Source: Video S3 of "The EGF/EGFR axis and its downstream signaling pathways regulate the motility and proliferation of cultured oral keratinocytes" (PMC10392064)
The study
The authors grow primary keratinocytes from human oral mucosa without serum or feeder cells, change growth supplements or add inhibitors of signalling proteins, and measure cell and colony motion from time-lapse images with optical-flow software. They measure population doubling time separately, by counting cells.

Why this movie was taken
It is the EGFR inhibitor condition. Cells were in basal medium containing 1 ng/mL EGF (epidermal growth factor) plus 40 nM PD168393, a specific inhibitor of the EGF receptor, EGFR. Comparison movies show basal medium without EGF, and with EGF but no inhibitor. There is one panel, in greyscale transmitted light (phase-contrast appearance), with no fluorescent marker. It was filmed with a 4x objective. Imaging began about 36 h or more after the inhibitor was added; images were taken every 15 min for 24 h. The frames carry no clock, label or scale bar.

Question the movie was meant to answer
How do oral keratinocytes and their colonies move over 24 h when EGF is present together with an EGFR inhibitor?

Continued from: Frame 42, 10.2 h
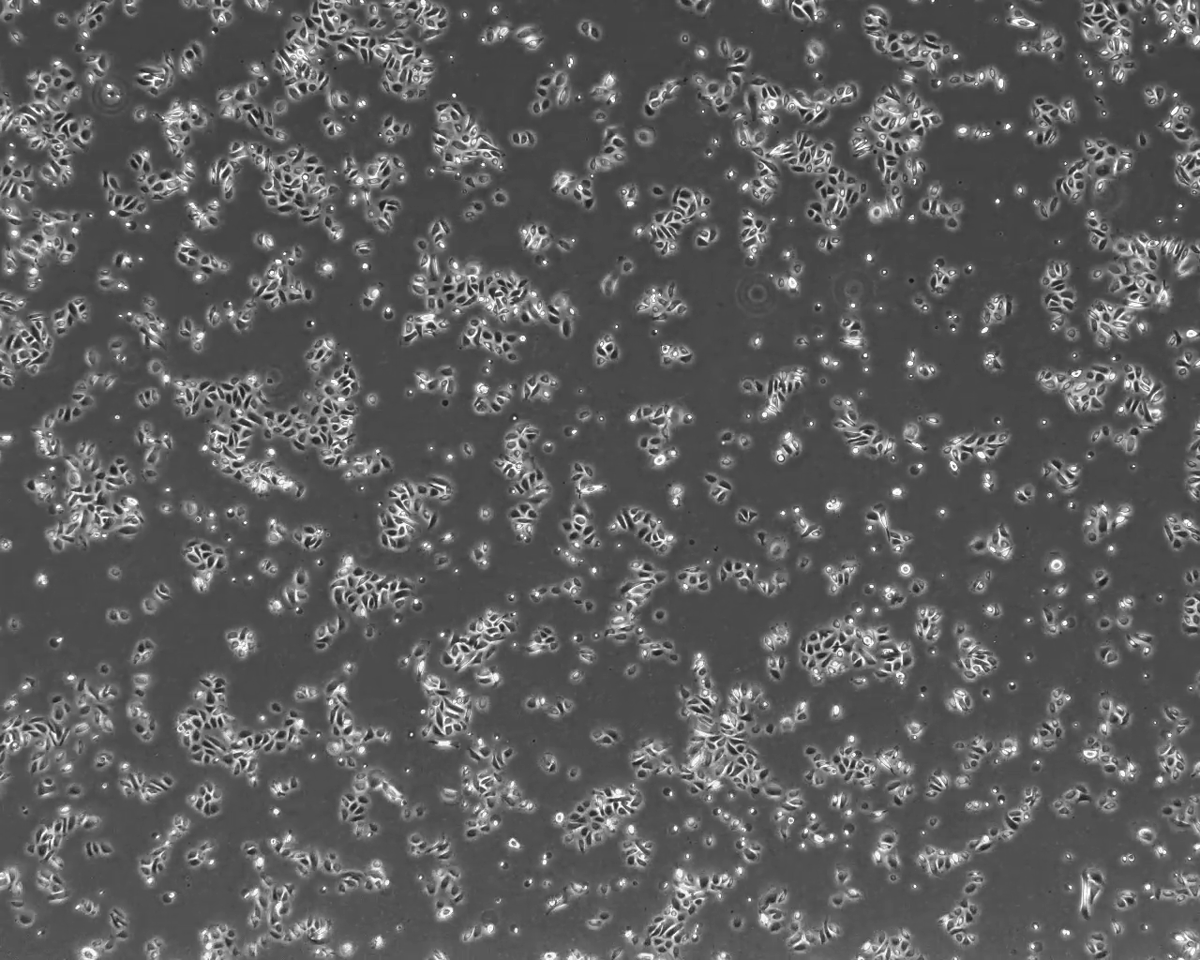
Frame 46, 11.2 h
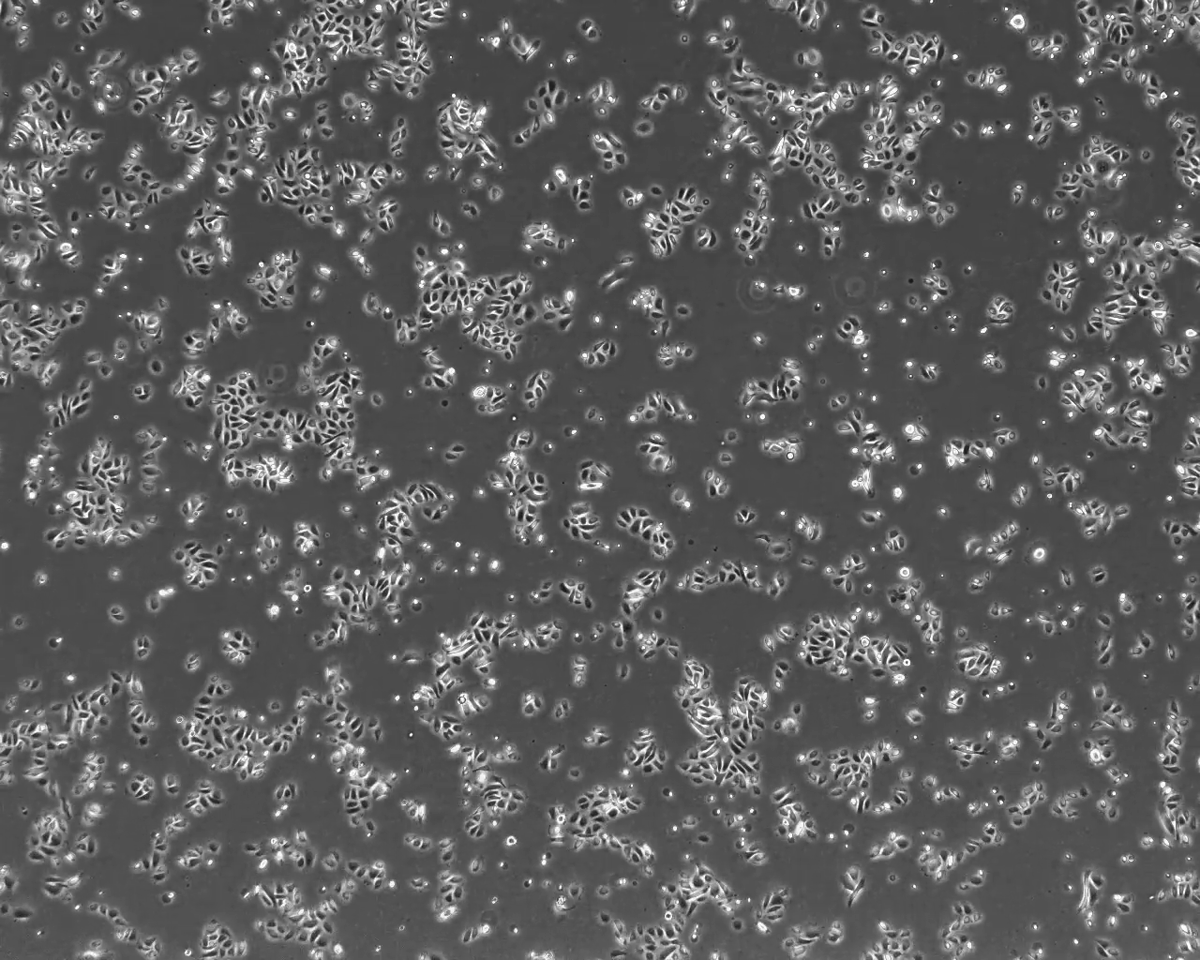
The keratinocytes keep the rejoined lobes connected, but the colony now sheds groups from its ends, still with EGFR inhibited. The bridge persists through 11.2 h, although it stays only a few cells deep. The outer tip of the compact lobe pinches off as a small cluster by about 10.8 h, and the tail along the colony's lower edge draws together and separates by 11 to 11.2 h as an elongated island. Whole groups come away, so adhesion holds within each while failing at the narrow neck between them.

Elsewhere, a colony above meets its neighbour by about 11 h, a straggling group gathers into a compact island, and a compact colony farther away stretches into an arc.

Probably, outward crawling and actomyosin tension pull on the few cadherin contacts at each neck until they release. The surviving bridge shows that narrowness alone does not decide where a colony breaks; local crawling direction or junction strength may matter too.

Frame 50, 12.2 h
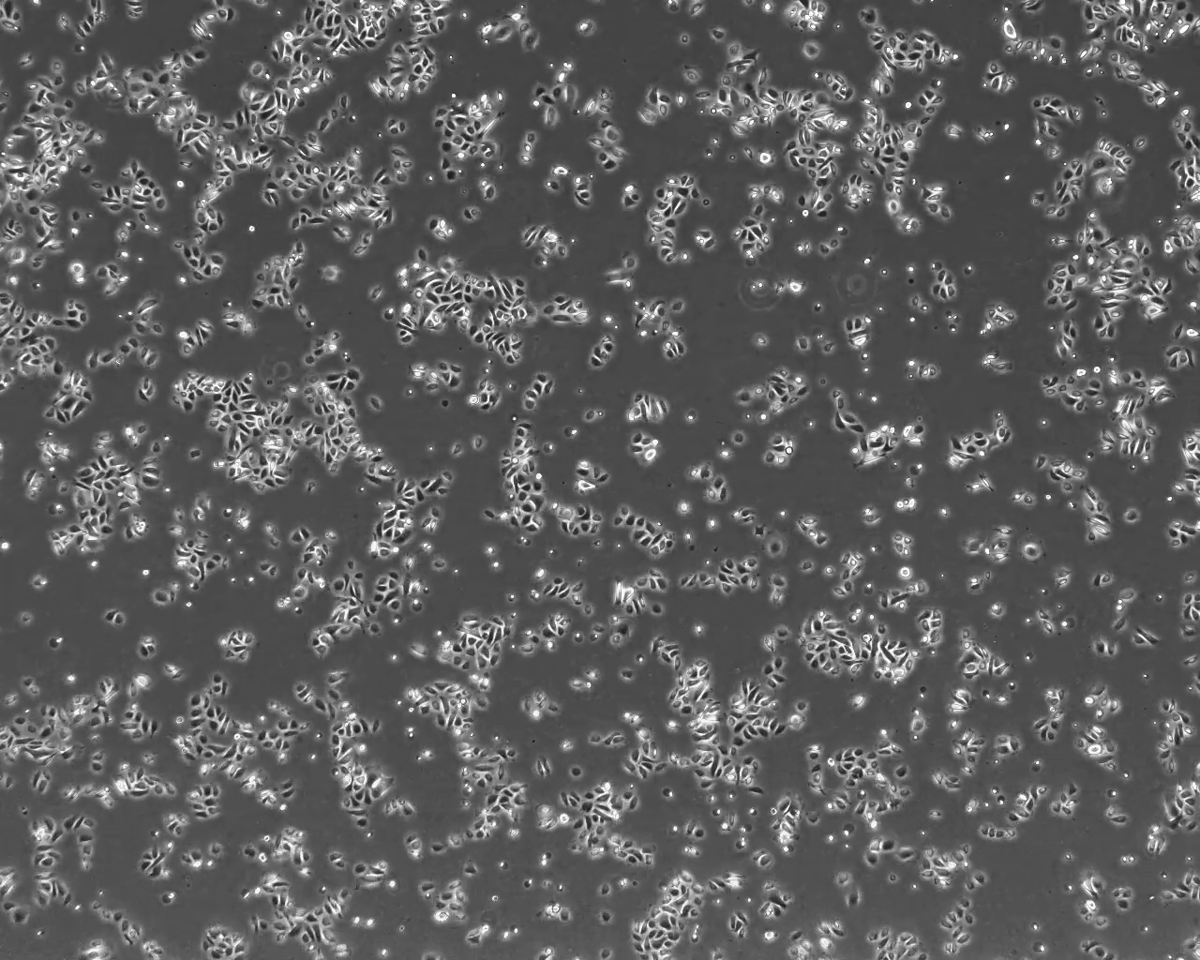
The keratinocytes reverse the shedding seen an hour ago, so breakaway groups can still re-adhere with EGFR inhibited. The elongated island below the two-lobed colony contacts it again by about 11.8 h and becomes part of it by 12 to 12.2 h. The small cluster that had pinched off the outer tip of one lobe also rejoins by 11.8 to 12 h. The bridge fills into a broad sheet, while the opposite end sends a file of cells to the edge of a neighbouring colony by 12.2 h, though firm contact is uncertain. Above, a curved colony splits by about 11.5 h: one part becomes a separate island, while the rest links with neighbouring groups into a branched network by 12 h.

Cells across the field now move about 2.3 times as far per 15 min as in the first 3 h. In the companion field without EGF the rise over the same time is only about a quarter, so settling of the culture explains little of it; partial recovery of EGFR signalling is possible but not shown.

Detached groups probably stay near their parent colony, so modest integrin-based crawling restores contact and cadherin junctions re-form. Chance meetings could suffice; directed attraction is not shown.

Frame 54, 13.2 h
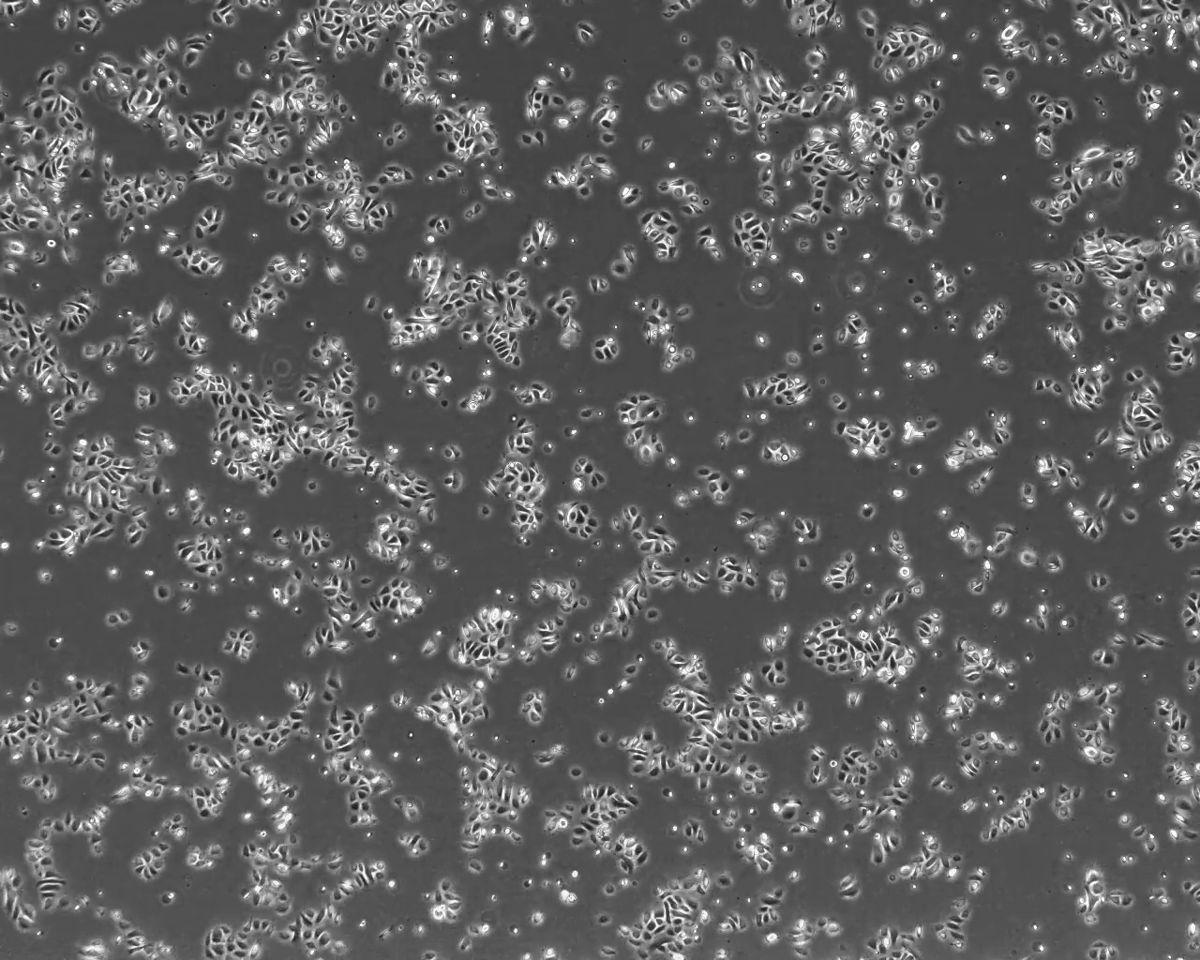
The keratinocytes now exchange whole groups between colonies, with EGFR still inhibited. The file from the two-lobed colony makes convincing contact with its neighbour by about 12.8 h, but the neighbour does not simply fuse with it. Its upper cells become part of the lengthening arm, while its lower cells gather into a separate compact island by 13 to 13.2 h. The two main lobes remain broadly joined throughout.

Above, a small island reaches the branched network by about 13 h through a few elongated cells, while a strand hanging from that network breaks and its free end meets a cluster below by 13.2 h. Farther away, three groups link into one branched colony.

Crawling cells at the tips probably form new cadherin junctions and then pull on them. The stretched linking cells fit such tension, though elongation during active crawling would look similar. Growth of one colony here therefore comes partly at another's expense, without requiring division.

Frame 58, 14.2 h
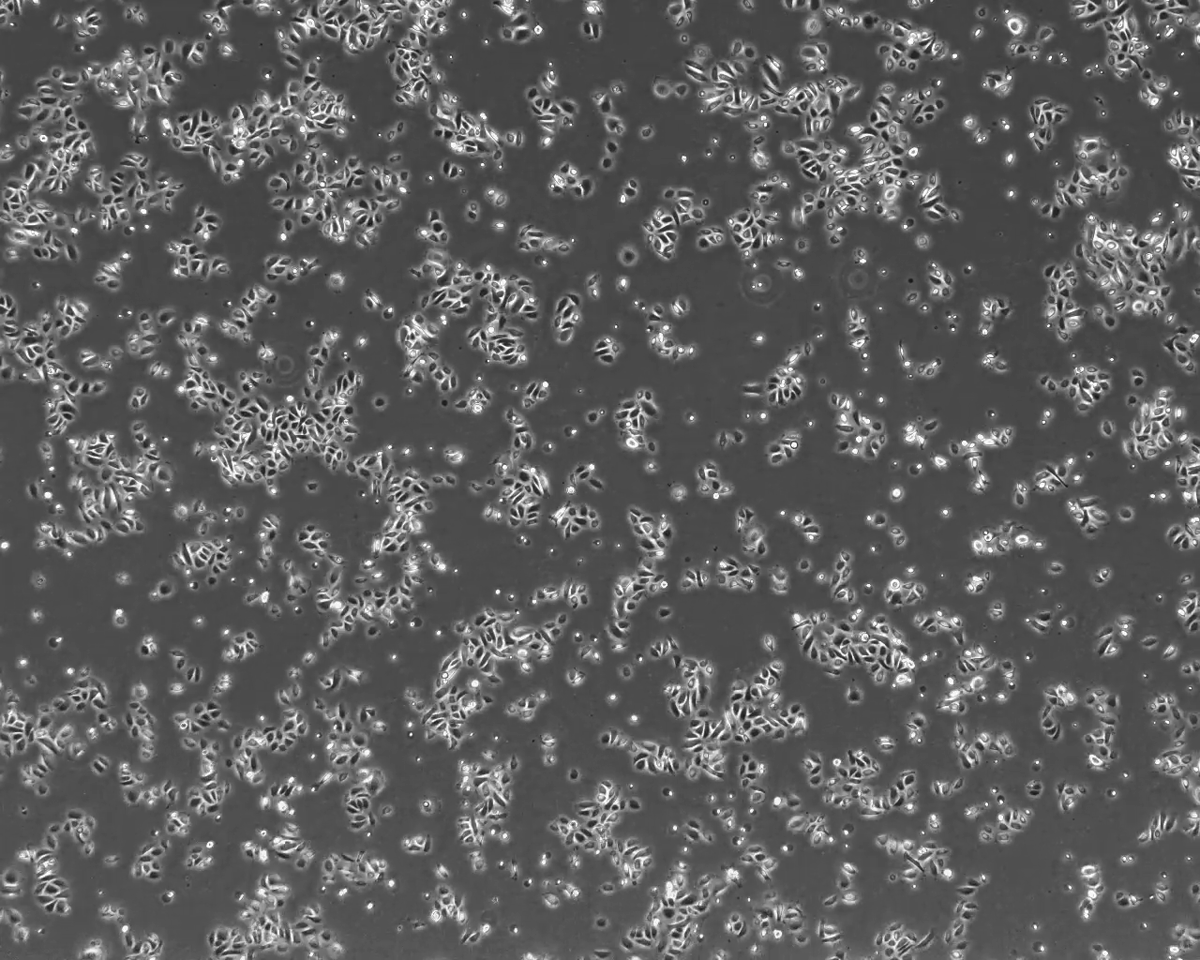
The keratinocytes keep swapping partners under EGFR inhibition, and the cells exchanged an hour ago are partly regrouping. The compact island left behind by the neighbouring colony meets the tip of the arm by about 13.8 h. By 14.2 h the two form one curved strip that reaches down to cells below, while the arm's base at the two-lobed colony has thinned to a few cells or possibly parted. The gain I described at 13.2 h may therefore be temporary.

The same trade occurs elsewhere: a compact colony merges with the group just below it into an arc by 13.8 h, as that group loses its link to the column of cells beneath. Above the two-lobed colony, the branched network breaks into separate islands.

Cells at a junction probably hold cadherin contacts on both sides, so crawling or contraction toward one partner strains the other. The near-simultaneous gain and loss fits this, but independent crawling could also produce it.

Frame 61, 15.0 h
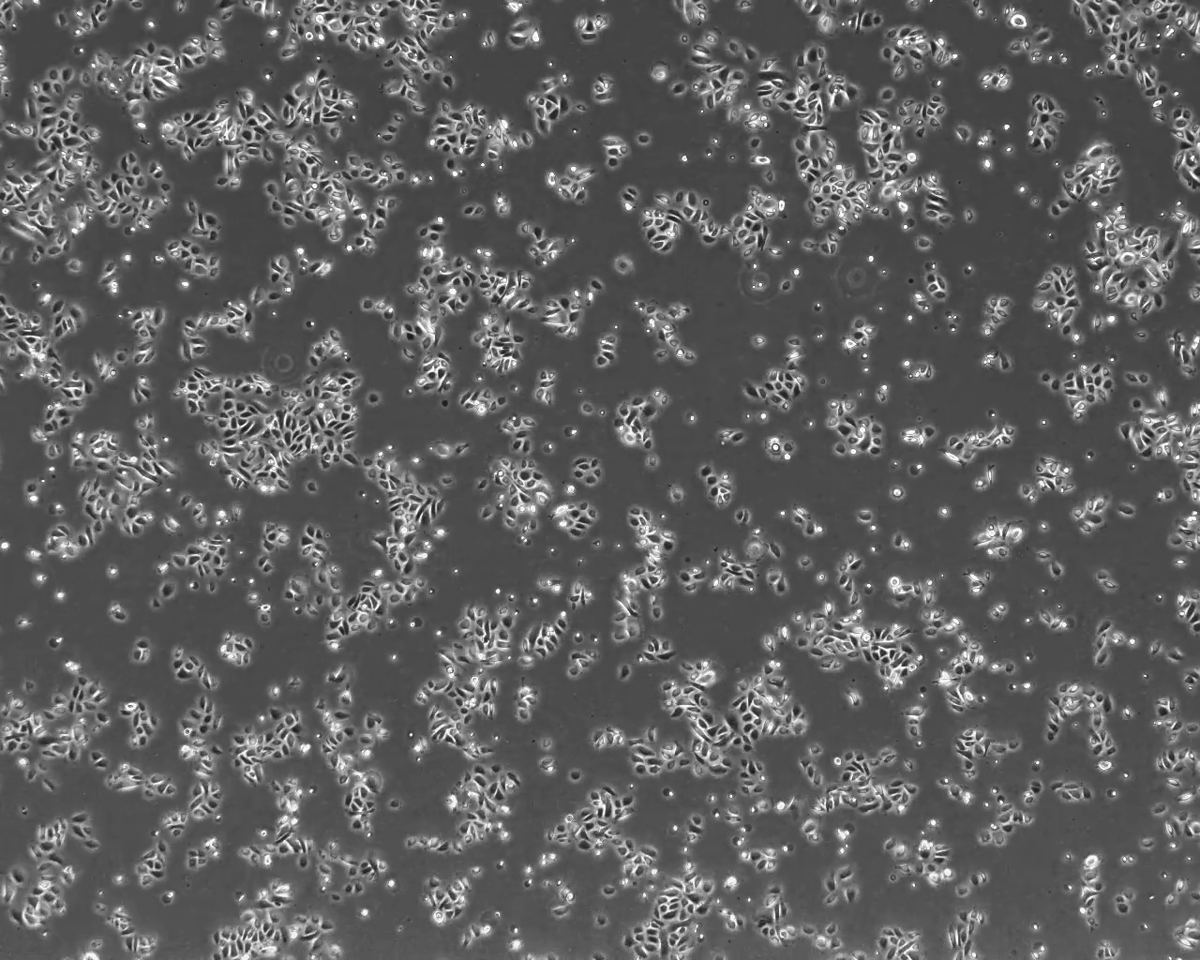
The keratinocytes draw the two-lobed colony into one broad, compact sheet while its outlying cells defect, still with EGFR inhibited. The notch between its two upper arms shallows between 14.5 and 14.8 h, leaving a nearly straight upper edge by 15 h. Cells at the tip of one arm end up with a small strand above, and the other arm's tip is almost detached. At the opposite corner, a thin chain of cells still holds the curved strip, so that link had not parted.

Two colonies above make contact by about 14.8 h and join more broadly by 15 h, whereas a strip nearby breaks by 14.5 h, its free cells gathering into an island. The arc sheds its upper end and again nears the column beneath.

Edge cells may crawl into the notch, or actomyosin tension may shorten the concave margin, as in other epithelia. Either way, these cells rearrange faster than division could explain.

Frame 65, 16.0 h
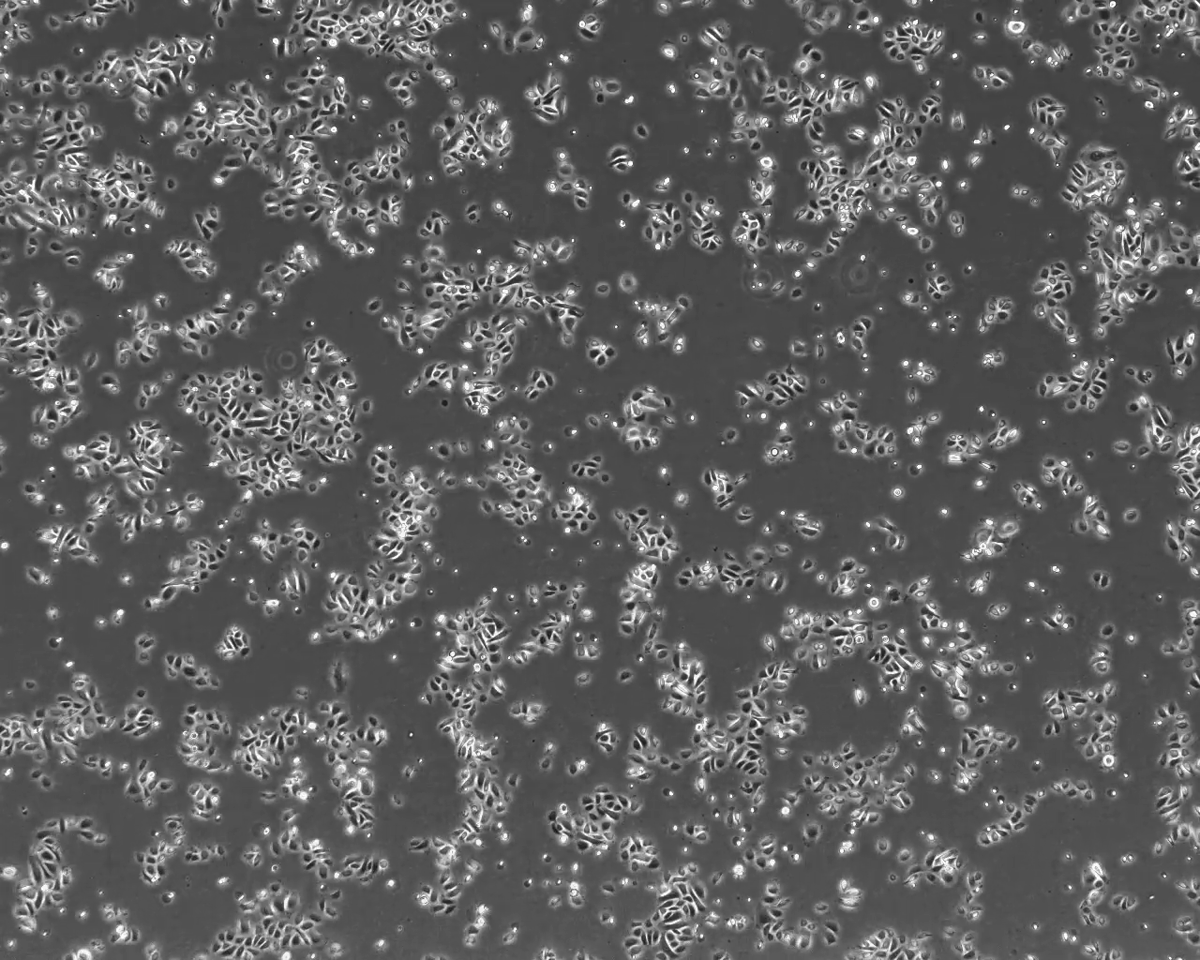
The keratinocytes keep the large fused colony compact while it renegotiates its margins, still with EGFR inhibited. The thin chain holding the curved strip at its lower corner gives way by about 15.5 h, and a clear gap separates them at 16 h. Meanwhile, the nearly detached group on the opposite, upper corner is drawn back in by about 15.8 h. The upper notch partly reopens, so its closure was not final.

Above, a chained strand splits by 15.2 h into two groups that stay apart. In a neighbouring colony, cells leave the end of one branch and gather with a small group beneath another. Farther below, separate groups link end to end by about 15.5 h into a long column that persists.

Loss at one corner and recapture at another probably reflects local differences in crawling and cadherin contact. The body stays cohesive, perhaps because its cells share junctions with many neighbours, whereas cells in a chain have few.

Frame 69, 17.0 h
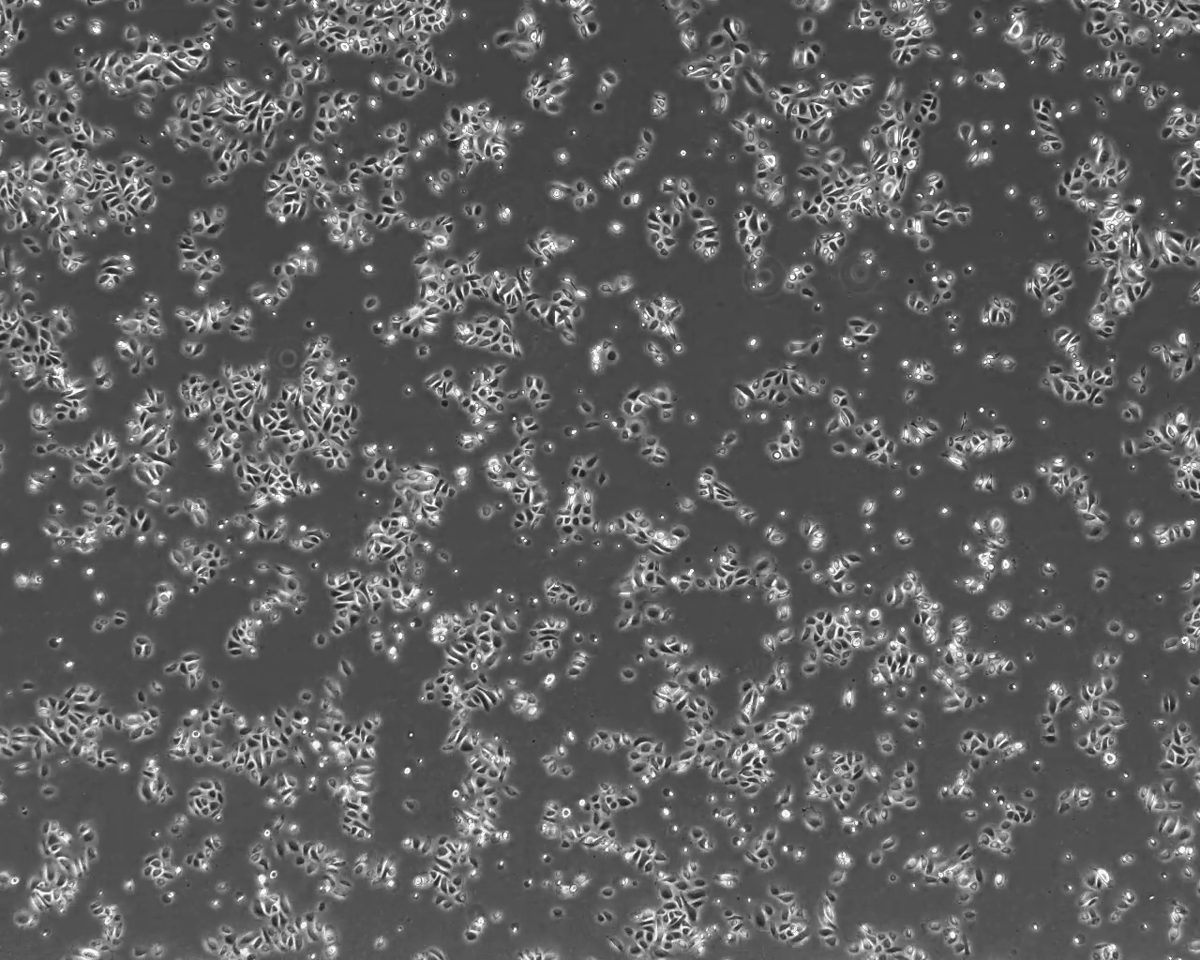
The keratinocytes of the large fused colony now loosen from within, with EGFR still inhibited. Cells stay packed until about 16.5 h, but by 16.8 to 17 h bare gaps open in the interior and the lower part hangs on by a narrower neck, while the colony's overall footprint hardly changes. This weakens my suggestion that many neighbours keep the body cohesive: interior cells also let go.

Just above, the middle of a branched colony draws together and pulls off its upper neighbour by about 16.5 h, leaving a compact island and a clear gap. Elsewhere, cells at the top of a column join the group beside them into an arch by 16.8 h as their link to the column below weakens, and a compact group uncoils into a loose hook.

Interior cells probably crawl in different directions, straining cadherin junctions locally; cell shape change or contraction could also open gaps without net migration.

